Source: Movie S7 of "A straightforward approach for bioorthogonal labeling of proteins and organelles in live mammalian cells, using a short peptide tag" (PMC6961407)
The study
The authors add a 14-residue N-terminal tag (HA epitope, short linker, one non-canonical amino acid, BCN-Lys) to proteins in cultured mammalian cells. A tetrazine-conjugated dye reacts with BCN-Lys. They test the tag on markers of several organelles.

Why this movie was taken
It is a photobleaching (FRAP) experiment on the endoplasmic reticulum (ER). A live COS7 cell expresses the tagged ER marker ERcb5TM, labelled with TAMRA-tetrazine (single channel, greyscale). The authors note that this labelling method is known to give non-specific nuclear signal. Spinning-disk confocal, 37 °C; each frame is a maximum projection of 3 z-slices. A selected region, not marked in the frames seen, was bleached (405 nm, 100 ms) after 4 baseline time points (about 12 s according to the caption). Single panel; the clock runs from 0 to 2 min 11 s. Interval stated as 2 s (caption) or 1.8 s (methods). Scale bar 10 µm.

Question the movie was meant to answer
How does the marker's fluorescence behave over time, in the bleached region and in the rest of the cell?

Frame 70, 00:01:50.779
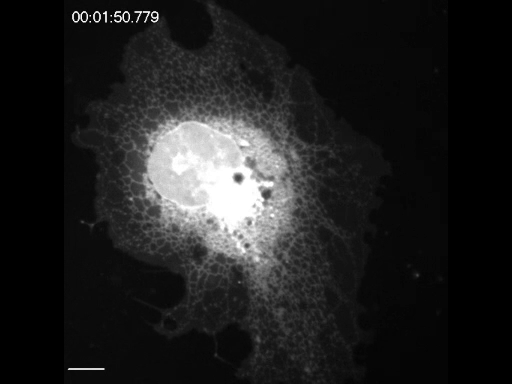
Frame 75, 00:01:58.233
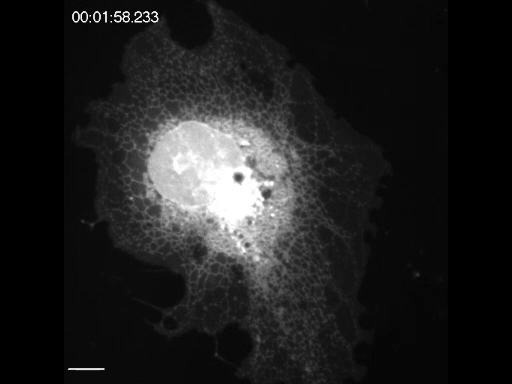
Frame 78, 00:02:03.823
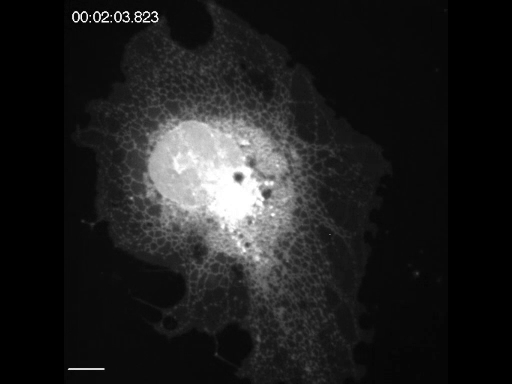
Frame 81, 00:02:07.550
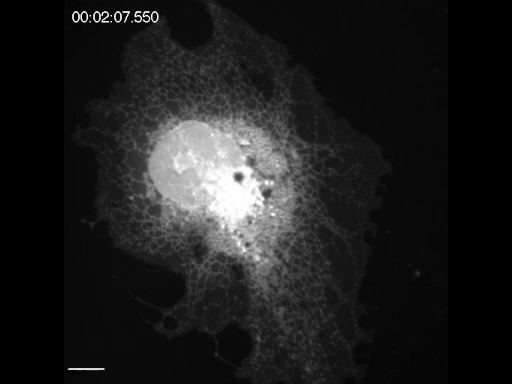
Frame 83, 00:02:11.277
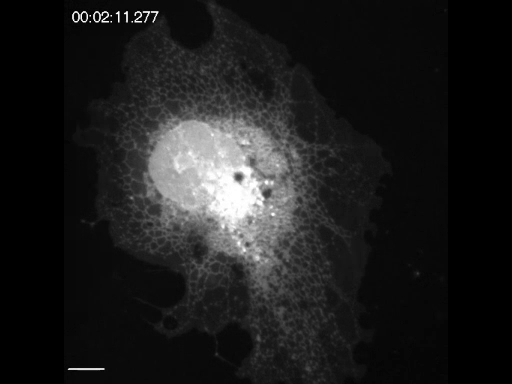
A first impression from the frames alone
A round, dark, rimmed opening appears in the thin lamella, expands quickly and stops at about 3.6 µm. Seen: the opening is absent at 1:41 and a small spot by about 1:45. It is about 3 µm wide at 1:51, 3.4 µm at 1:58 and 3.6 µm by 2:04, then stays constant to the end. Its centre stays put, it rounds up, it has a rim, and its interior is nearly as dark as outside the cell. Known: in endothelial cells, transcellular tunnels open in thin cytoplasm and stop when a contractile cable at the edge restrains them; macropinosomes also round up. Inference: fast growth that slows and stops, with an empty interior, fits a self-limiting tunnel through the lamella at least as well as a macropinosome. A spontaneous tunnel in an ordinary COS7 cell would be unusual. The paper's question does not concern it.

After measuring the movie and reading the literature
A micron-wide dark opening appears in thin cytoplasm
In one monkey kidney cell filmed for another purpose, a round dark opening about 3 µm wide appears within about four seconds in a thin corner of the cell and widens slowly to about 4 µm; it resembles the tunnels described through drug- or toxin-treated blood-vessel cells, but whether it goes right through was not shown.

What could not be shown comes first. This is one opening in one cell, and nothing in the data proves that it passes through the cell. The only available test, whether its interior is as dark as a real open gap, came out against it.

The event itself is real. In a thin lobe at the lower left, far from the bleached strip, diffuse cytoplasmic signal and ER disappear from a round patch. Nothing is there at 103.3 s. The patch darkens over the next two to three time points and is 3.1 µm across at 107 s, at half-height. It then slows, pauses from 109 to 113 s, and creeps on to 4.0 µm at 131 s, or 3.6 µm with a stricter threshold. A bay used as control stays flat until the last two time points, when the image dims. The first reader's timing was late, and neither the plateau nor the rim was borne out: the edge has ordinary lamella brightness.

A tunnel is the leading reading, at about even odds. The sheet lost about 80% of its signal in a projection of three slices, rounded up, and stayed nearly in place, with no bright ruffle or thinning beforehand. The lobe's signal fell about 10% and it did not widen, but a brightness drift across the cell weakens that point. The early rate, about 2 µm² per second, is of the order of the 1.1 to 2.4 published for toxin-induced endothelial tunnels.

Against it, a haze model predicts the open gap beside the patch to within 0.2 grey levels, yet the patch is 2.4 levels too bright, about 15% of the lamella signal, partly in a persistent spot. A residual sheet or strand, a vacuole, or compression could explain this. No contractile cable is visible; a self-limiting edge is only an analogy from PMC5490010.

Of five other movies opened, one (S6, Exo70) shows by eye a similar enclosed gap growing in a thin corner, with a larger neighbour later breaking to the outside. It is unmeasured, a single slice, a different protein, and its clock is ambiguous. Sampled frames of S1, S2 and S5 showed none.

The paper does not mention it; Fig. 7c crops the site out and ends earlier. Nearest known are tunnels in endothelial cells given toxin or a ROCK inhibitor. What would be new is a single instance in a COS7 cell without a stated inhibitor. A z-stack, a membrane marker and a fluid dye would decide.

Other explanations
1. Incomplete opening: a blister or indentation with a membrane sheet or strand left, about 25%. For: residual signal with its own stable structure. Against: little; optically close to a tunnel and perhaps a stage of one.
2. Macropinosome or swelling vacuole, about 20%. For: round, residual interior signal, widening slowly. Against: no ruffle-like brightening before, large within two to three time points, no inward travel or shrinkage in 26 s, no widening of the lobe (weak because of drift). The ER label does not mark membrane ruffles specifically and follow-up is short.
3. Other or artefact (codec, focus, display), about 5%. The outline persists in 14 distinct time points while a control bay is flat, so the event itself is not an artefact; the residual interior signal might be partly compression.
Light damage or labelling stress is a possible trigger for any of these and is untested. The 405 nm pulse was about 93 s earlier at the other end of the cell, so direct bleaching is not the dark disc.
ER-free mesh only: rejected, because the diffuse haze (20-25 in the meshes of this lobe) is lost too.

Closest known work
Nearest: PMC10959525 (opened, passages): ExoC3-treated HUVECs, tunnels opening at 1.1 µm²/s, 2.4 after caveolin-1 loss. Same: abrupt growth in thin cells, similar rate. Differs: endothelial, RhoA-inhibiting toxin, identified tunnels, many cells.
PMC5490010 (opened, passages): actomyosin cable limits tunnel widening in endothelial cells. Same: fast then limited widening. Differs: cable shown there, not here.
PMC8185649 (opened, passages): tunnels in HUVECs treated with Y27632, WAVE enriched at closing tunnels. Differs: drug-induced, closing phase.
PMC8590015 (not opened, abstract): new macropinosomes move inward through the actin network; bears on rival 2.
Left as new, if it is a tunnel: one instance in a COS7 cell with no toxin or Rho/ROCK inhibitor stated. Title/abstract searches found no such report, which is weak evidence of absence.

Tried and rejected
Drift and brightness change as the cause: rejected with a control bay and a whole-cell ratio map. Pre-event thinning: none found. Exponential fit of area gave an onset of 101.7 s, before the opening exists, so that model fits badly and is not used. Empty interior tested against a real open gap: failed. Dark spot at (245,68) as a second example: present from frame 1, not an event; the dark patch beside it is the slow-refilling part of the bleached strip. Large dark areas on the left of Movie S6: not counted, crowded by Exo70 rings.

